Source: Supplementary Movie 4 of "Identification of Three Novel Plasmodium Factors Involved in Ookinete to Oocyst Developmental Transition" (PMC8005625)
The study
The authors disrupt three genes, PIMMS01, PIMMS57 and PIMMS22, one at a time in the rodent malaria parasite Plasmodium berghei and test the mutants at successive steps of development in the mosquito. The ookinete is the crescent-shaped stage that normally crosses the mosquito midgut wall.

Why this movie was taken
It belongs to a motility assay comparing mutants with the parental line, c507. Here the parasites are Δc57: part of PIMMS57 is replaced by a drug-resistance cassette in c507, which constitutively expresses GFP. Ookinetes from a 24 h in vitro culture were embedded in Matrigel on a slide. Single greyscale panel, apparently transmitted light; no colour marker, clock or scale bar is visible. The other objects in the field are not identified by the paper. There are 121 frames. Timing is uncertain: the caption says 20 frames per second for 2 min, the methods one frame every 5 s for 10 min.

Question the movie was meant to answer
Do ookinetes lacking functional PIMMS57 move in Matrigel, and if so, how and how fast?

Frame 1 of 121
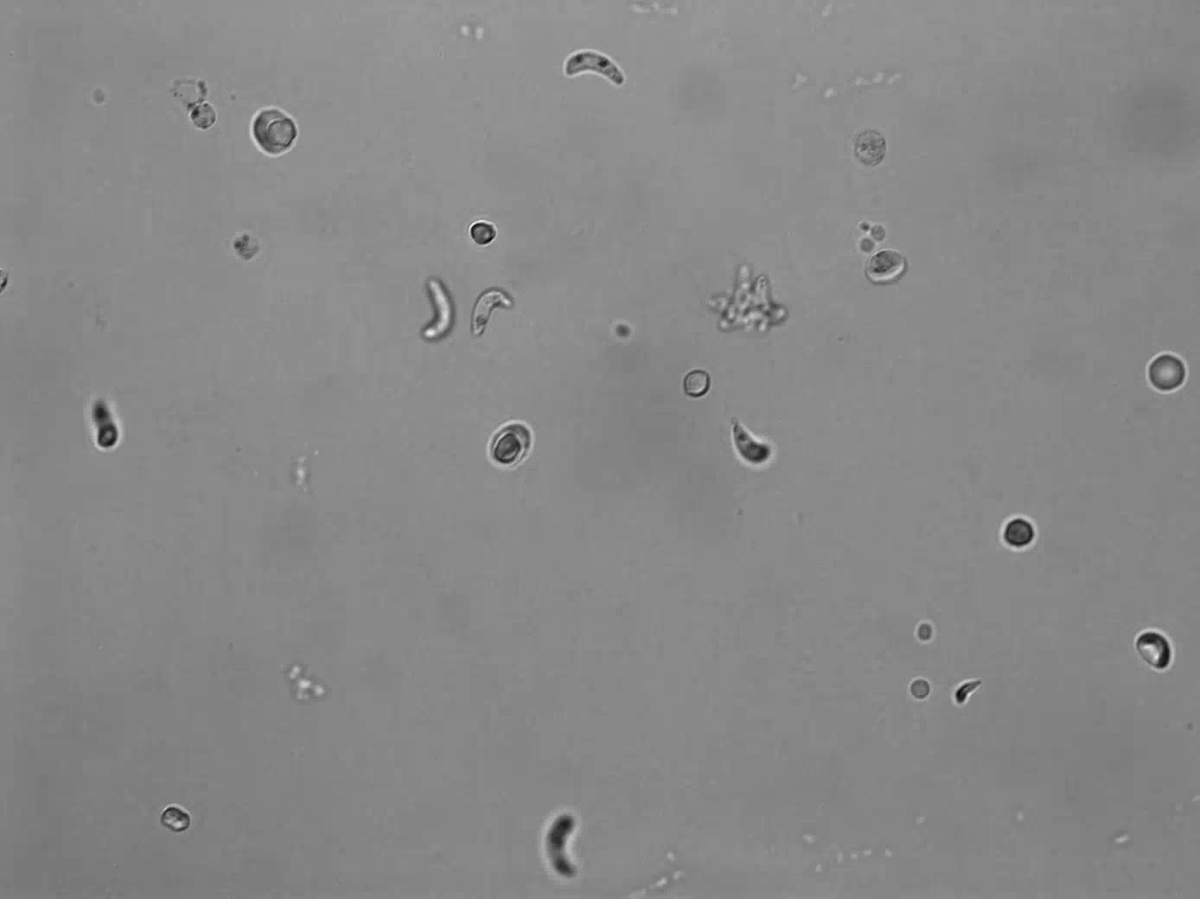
These are Δc57 *Plasmodium berghei* ookinetes, the motile stage that forms from the zygote in the mosquito blood meal and must glide across the midgut wall. In other work, ookinetes glide without cilia or crawling protrusions. Micronemes at the apical end secrete adhesins such as CTRP, and an actin-myosin motor between the plasma membrane and the inner membrane complex drives the bound adhesins rearward, pushing the cell forward. Subpellicular microtubules help hold the crescent shape, and wild-type cells have a left-handed twist and follow left-handed corkscrew paths in Matrigel (PMC4286792). Matrigel gives the parasite a three-dimensional matrix to push against, so the assay asks whether this machinery still works without functional PIMMS57.

At the start, several mutants have formed curved, elongated bodies, including two lying side by side near the middle of the field, so gross ookinete shaping does not strictly need intact PIMMS57. Dark inclusions in some are probably haemozoin carried over from the blood stage. Some crescents look bright and others dark, probably because they lie at different depths. A tapered cell with one swollen end could be an ookinete seen obliquely or an incompletely transformed retort; the rounded cells are probably blood cells, unfertilised female gametes or zygotes. One frame cannot show whether any parasite is gliding.

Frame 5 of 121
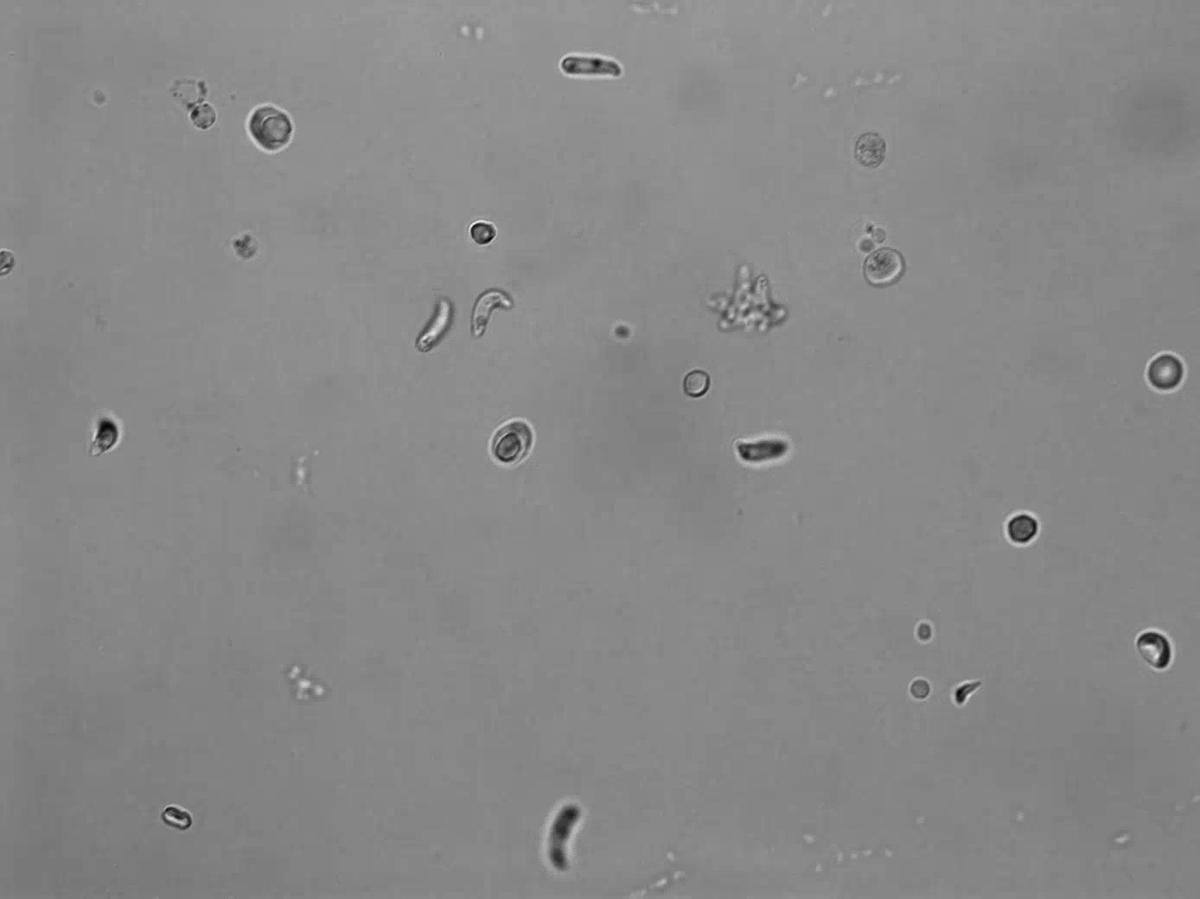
Several Δc57 ookinetes are now moving, so intact PIMMS57 is not needed to start the motor, although net advance is still well under a body length. The uppermost crescent keeps its length but turns from arched to almost straight in outline, as expected if a rigid curved cell rolls about its long axis. Left of the central pair, one ookinete swings and shifts while its neighbour barely moves. That contrast and the stationary debris argue against stage drift or gel flow, and favour adhesion and actomyosin-driven gliding in individual cells. Rolling with advance would fit the helical motion known from other ookinetes, but a full turn is not yet visible.

The tapered cell, which could have been a retort, extends into a full-length profile within a few frames, so it was more likely an ookinete seen obliquely. A few rounded cells also shift or turn slightly; they may be tugged through the gel, or some may be ookinetes seen end-on.

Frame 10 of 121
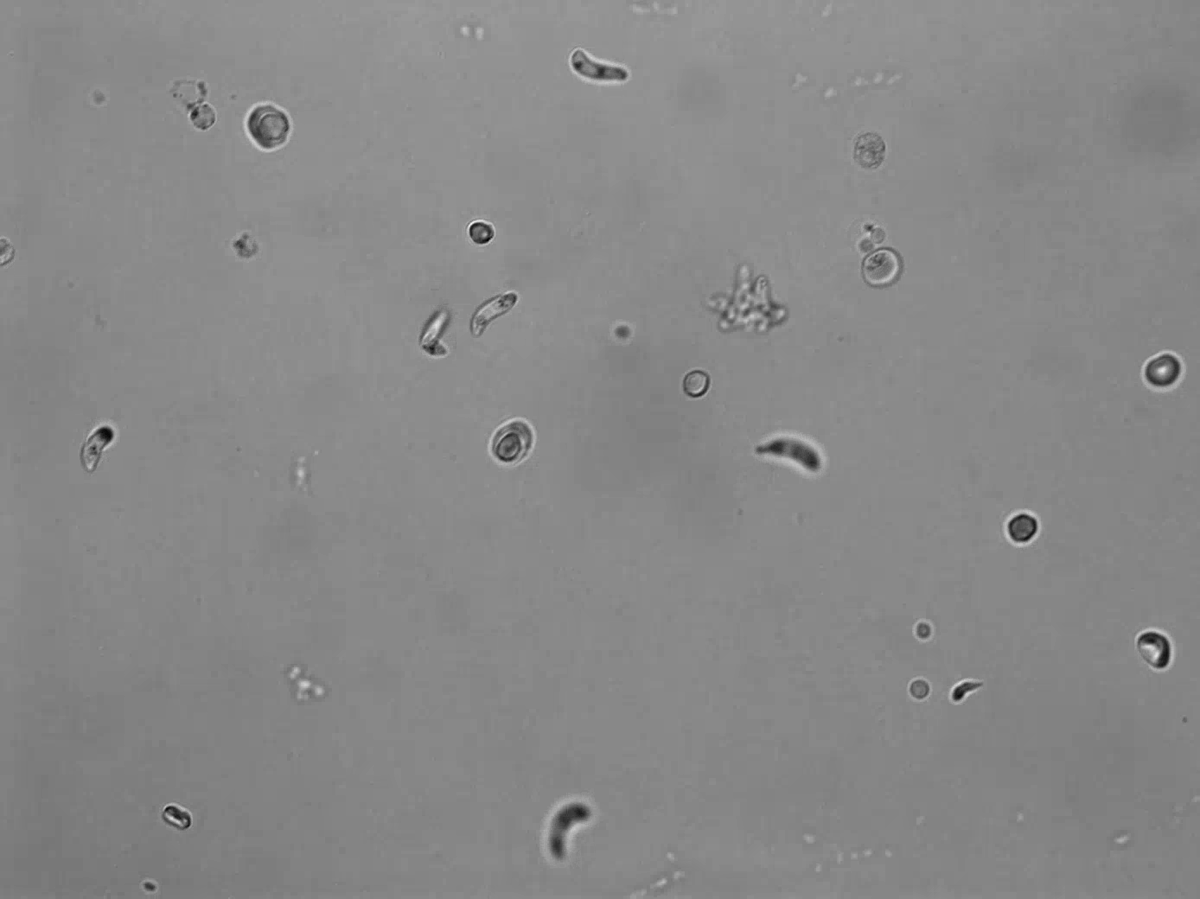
The Δc57 ookinetes are now rolling as they glide, and they convert that work into advance to very different degrees. The parasite right of centre travels steadily by a little under half a body length, its blunt, presumably apical end leading and the narrow end trailing, while its outline goes from short and straight to a long arch. The uppermost ookinete, nearly straight before, bows again but advances only slightly, supporting rotation of a fixed curve.

The left member of the central pair and the lowest crescent also change curvature while creeping forward by only a seventh of a body length or so, and the right-hand partner, quiet earlier, now loses its hook. Their motors are clearly on, but most of the visible change is turning rather than advance. The leftmost cell lengthens in profile, more likely by tilting level than by growing.

At 5 s per frame and a typical 10-12 µm length, the fastest parasite makes roughly 10 µm/min, close to the 10.5 µm/min measured for wild-type ookinetes in Matrigel (PMC4286792); 20 frames per second as real time would be implausibly fast.

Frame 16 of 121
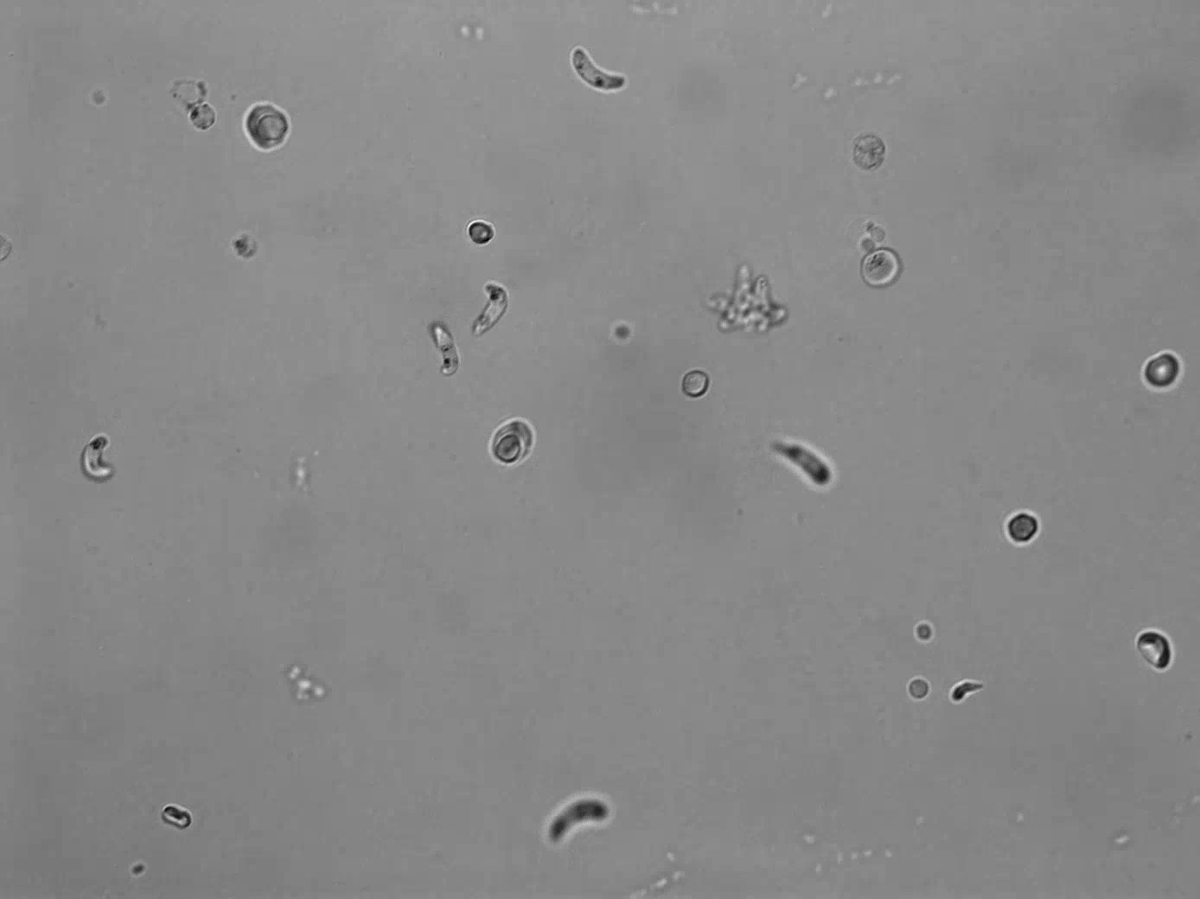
The Δc57 ookinetes keep gliding, but in bursts rather than at a steady pace. The parasite right of centre advances about a quarter of a body length, blunt end first, almost entirely in the first half of the interval. It then nearly stalls, its arch flattened, so the earlier 10 µm/min looks like a peak rather than a sustained speed. Traction probably lapses when adhesins release or fail to grip the gel, though some movement in depth could be hidden.

The left member of the central pair now moves along its lower end by about a quarter of a body length and swings its axis, while its neighbour turns and regains a hook with little advance. The lowest crescent straightens, arches again and slides forward by about a fifth of a body length, so its creep is real gliding. The uppermost bows further almost in place. The leftmost changes into a tight C, which rolling could expose, but some true bending is possible; no complete helical turn can be confirmed.

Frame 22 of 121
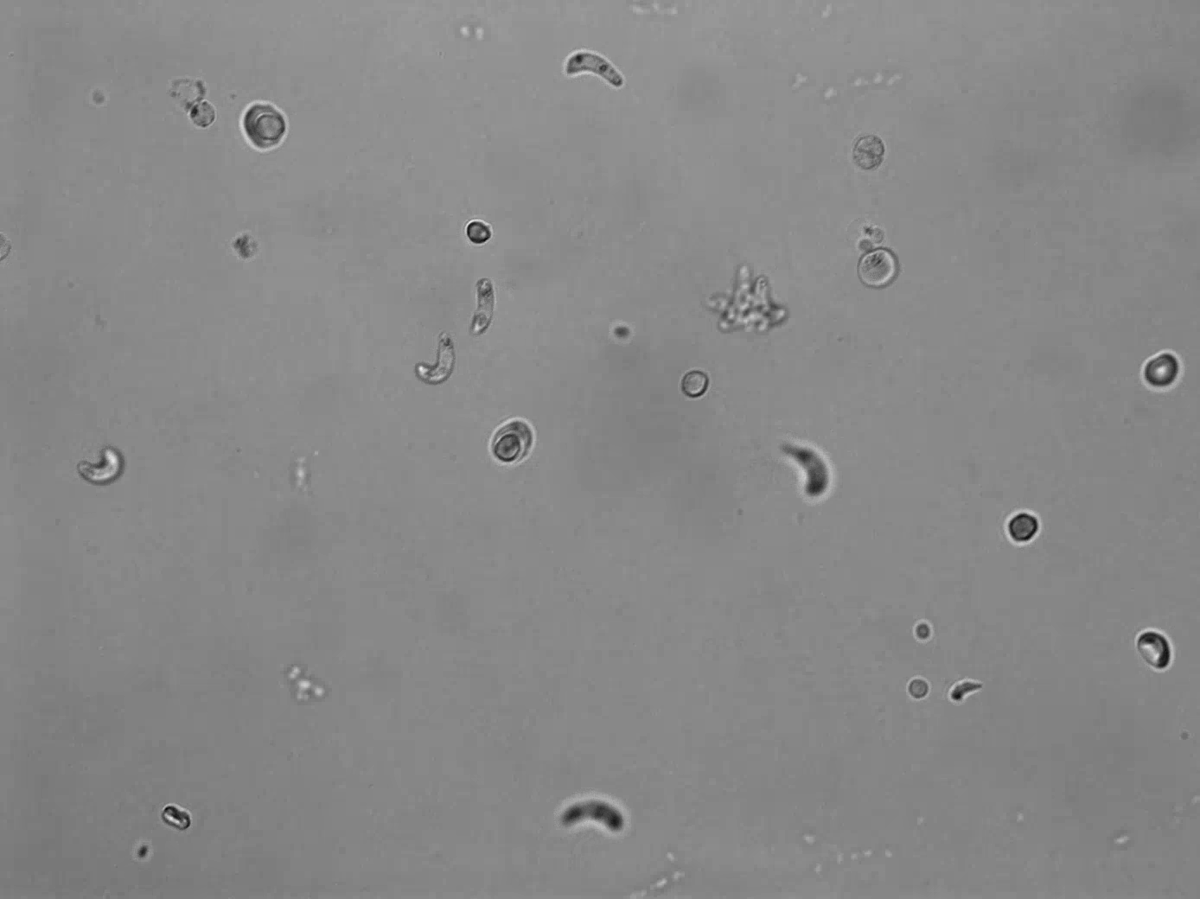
The Δc57 ookinetes are still driving rotation and slow gliding, and the clearest new evidence is a half-turn in the uppermost parasite. Its curve passes through a nearly straight profile and reappears facing the opposite side, as expected when a fixed crescent rolls about its long axis. It hardly advances, so its motor is probably generating torque with little forward grip.

The parasite right of centre stays stalled at first, then resumes, its blunt end swinging round as the narrow end follows only a short way. The lowest crescent creeps forward along its arc by about a quarter of a body length. The left central ookinete pushes its lower end into a hook and moves off that way, while its partner changes profile without travelling.

The leftmost cell stays a tight C while its opening turns by roughly a quarter circle. That suggests sliding along its own arc rather than rolling, and may give tight circling with little net travel.

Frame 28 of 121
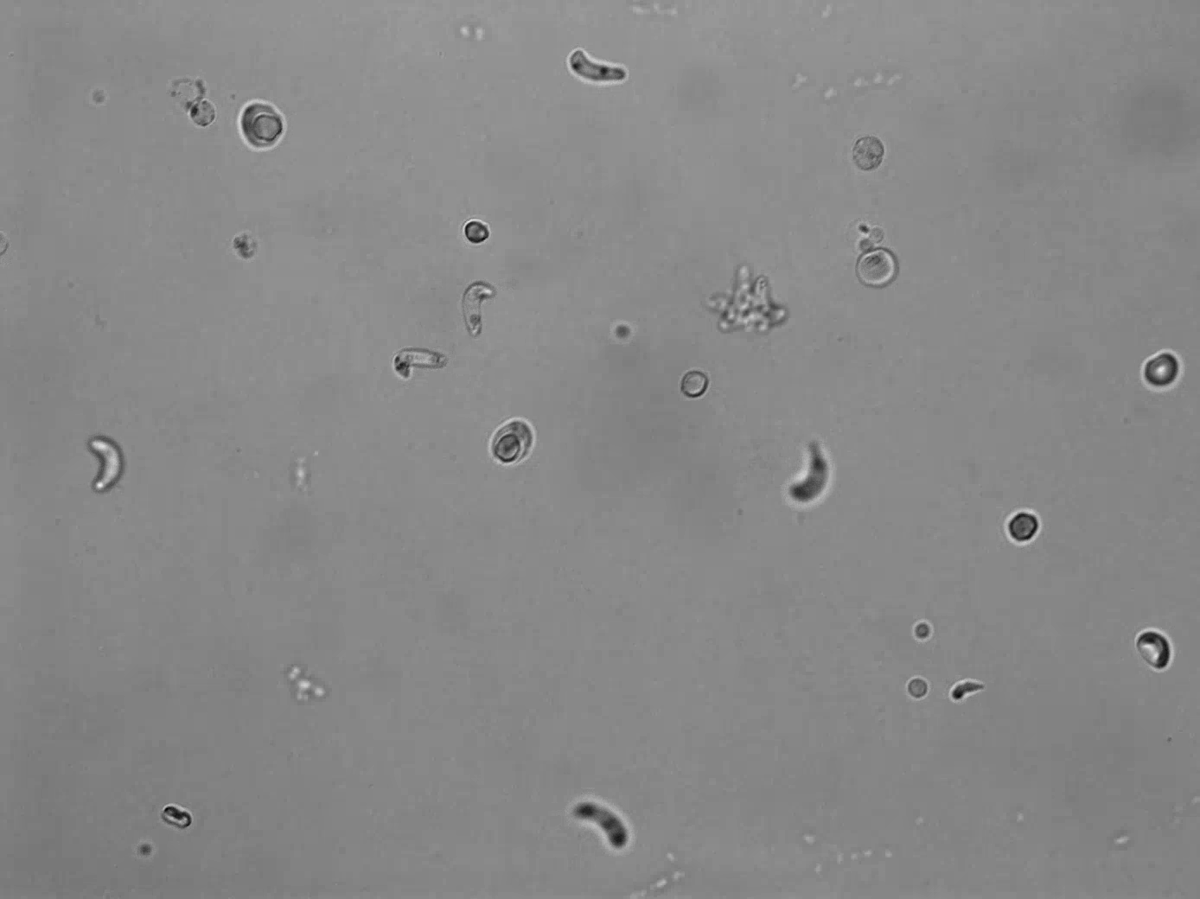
The Δc57 ookinetes are still using the motor in two ways: most of those moving slide along their own curve, while the uppermost mainly spins. Its arch passes through a nearly straight profile and reopens on the opposite side with almost no advance. Its inclusions lie differently here from the straight profile at the previous reversal, but match the one before that. The cell has therefore shown two opposite faces in turn and completed a full roll in one direction, in about 100 s at 5 s per frame, rather than rocking. In other work, wild-type ookinetes complete a helical loop in about 1.6 min (PMC4286792), and stationary rotation is one of their described gaits (PMC7471008).

The parasite right of centre pivots, its blunt end curling round as the narrow end follows, and the lowest crescent advances along its arc by about a third of a body length. The left central ookinete does similarly: its rear swings round behind the leading end, the body straightens, then the front hooks again. Its partner hooks one end but barely travels, so rearward adhesin transport probably still lacks traction there.

The leftmost cell turns further as its C opens, mostly in one quick step. Tilt or flexing must therefore add to the arc-sliding I proposed.

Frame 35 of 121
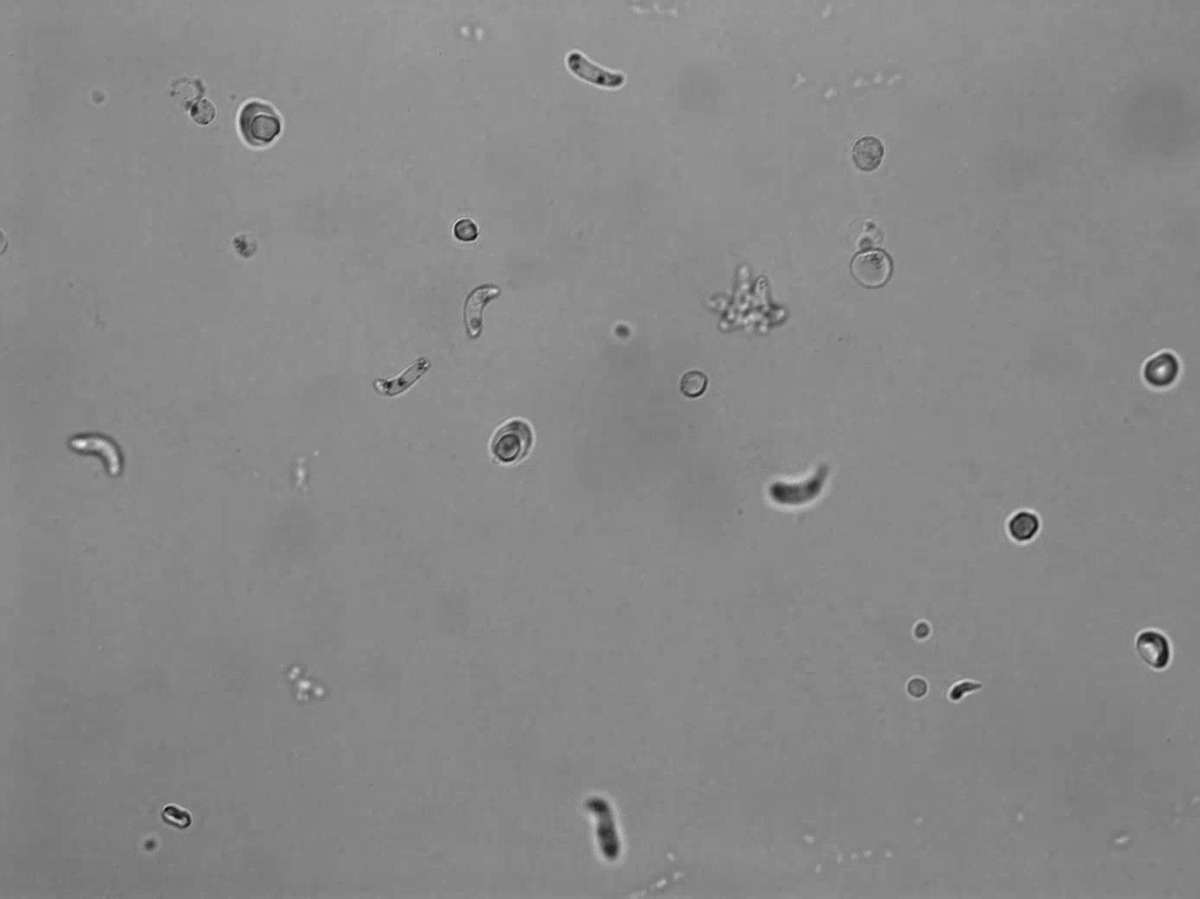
The Δc57 ookinetes are still turning motor force into travel, and one now moves as corkscrew gliding should. The left central parasite moves front-first by about a third to a half of a body length. Its downward hook opens into a broad arch, then a straight profile, and finally a shallow curve facing the opposite way. The bend that makes the hook stays within about a fifth of a body length of one place in the gel while the body slides through it, passing from the front third to the rear. A twisted cell following its own helical track would do this, though steering by flexing is not excluded.

The parasite right of centre has escaped its stall, its narrow end following the blunt end along an arc and slowing late in the interval. The lowest crescent slides similarly. The leftmost cell swings smoothly about its curve as both ends shift along the arc, which strengthens the arc-sliding reading.

The uppermost parasite deepens its bow and then flattens it again, the next part of a turn that is still running. The right central partner holds its hook and still barely travels. Intact PIMMS57 is therefore dispensable for productive gliding, but one mutant movie cannot show whether speed is normal.

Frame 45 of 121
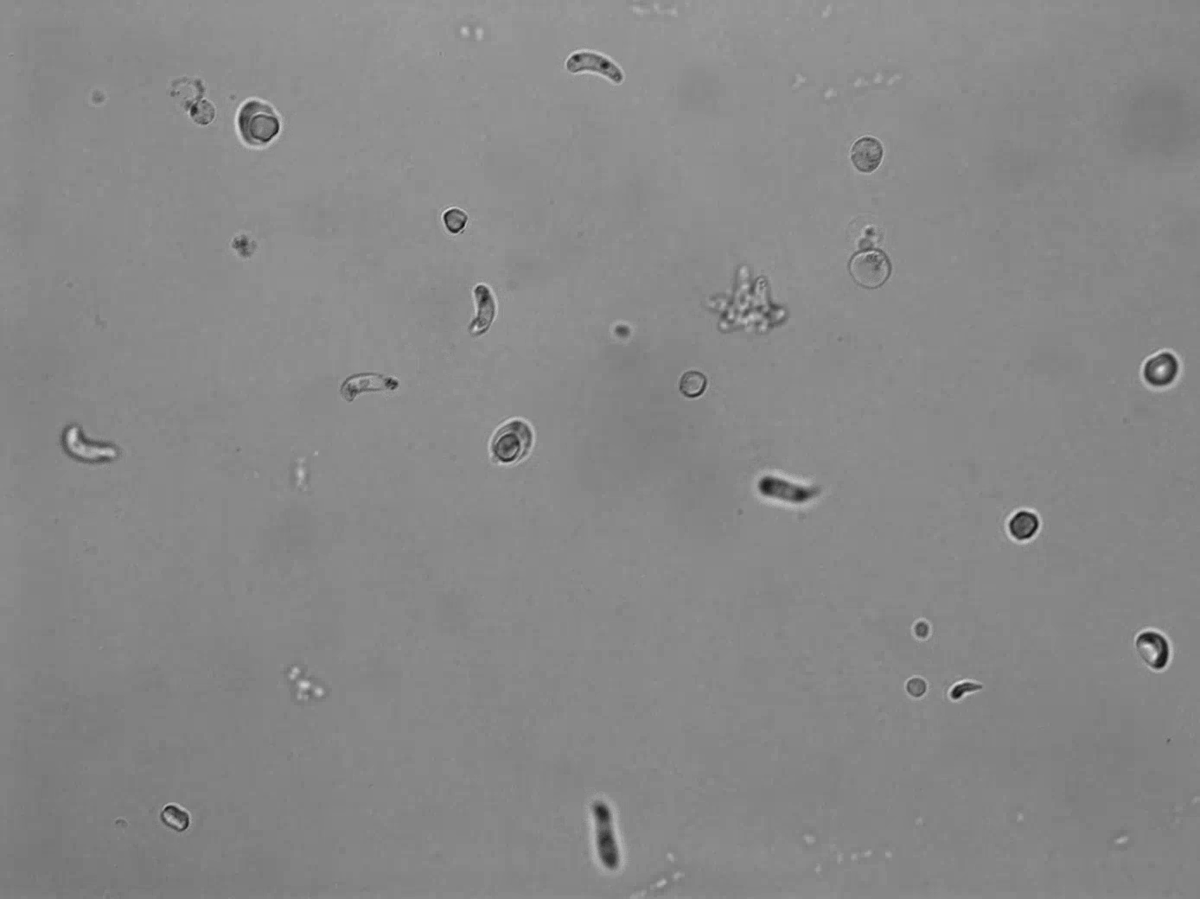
The Δc57 ookinetes are now clearly rolling, and one couples a turn to travel. The left central parasite advances about half a body length, front end leading, as its shallow curve flattens and a downward hook reappears. Together with the preceding half-roll, this probably completes a helical turn over roughly one body length, though a reversal in rolling direction is not excluded.

Its right partner gives the best evidence for rolling of a fixed shape. Its hooked end swings to point through the depth of the gel, appearing as a dark round spot on a foreshortened body, then reopens on the opposite side. The cell barely advances, so its motor probably produces torque that finds little forward traction.

The uppermost parasite also reverses its curve in place, continuing its steady turning. The leftmost reverses too, passing through a slightly S-shaped profile, so arc-sliding alone no longer explains its motion. The parasite right of centre and the lowest crescent straighten and creep forward more slowly than the left central one.

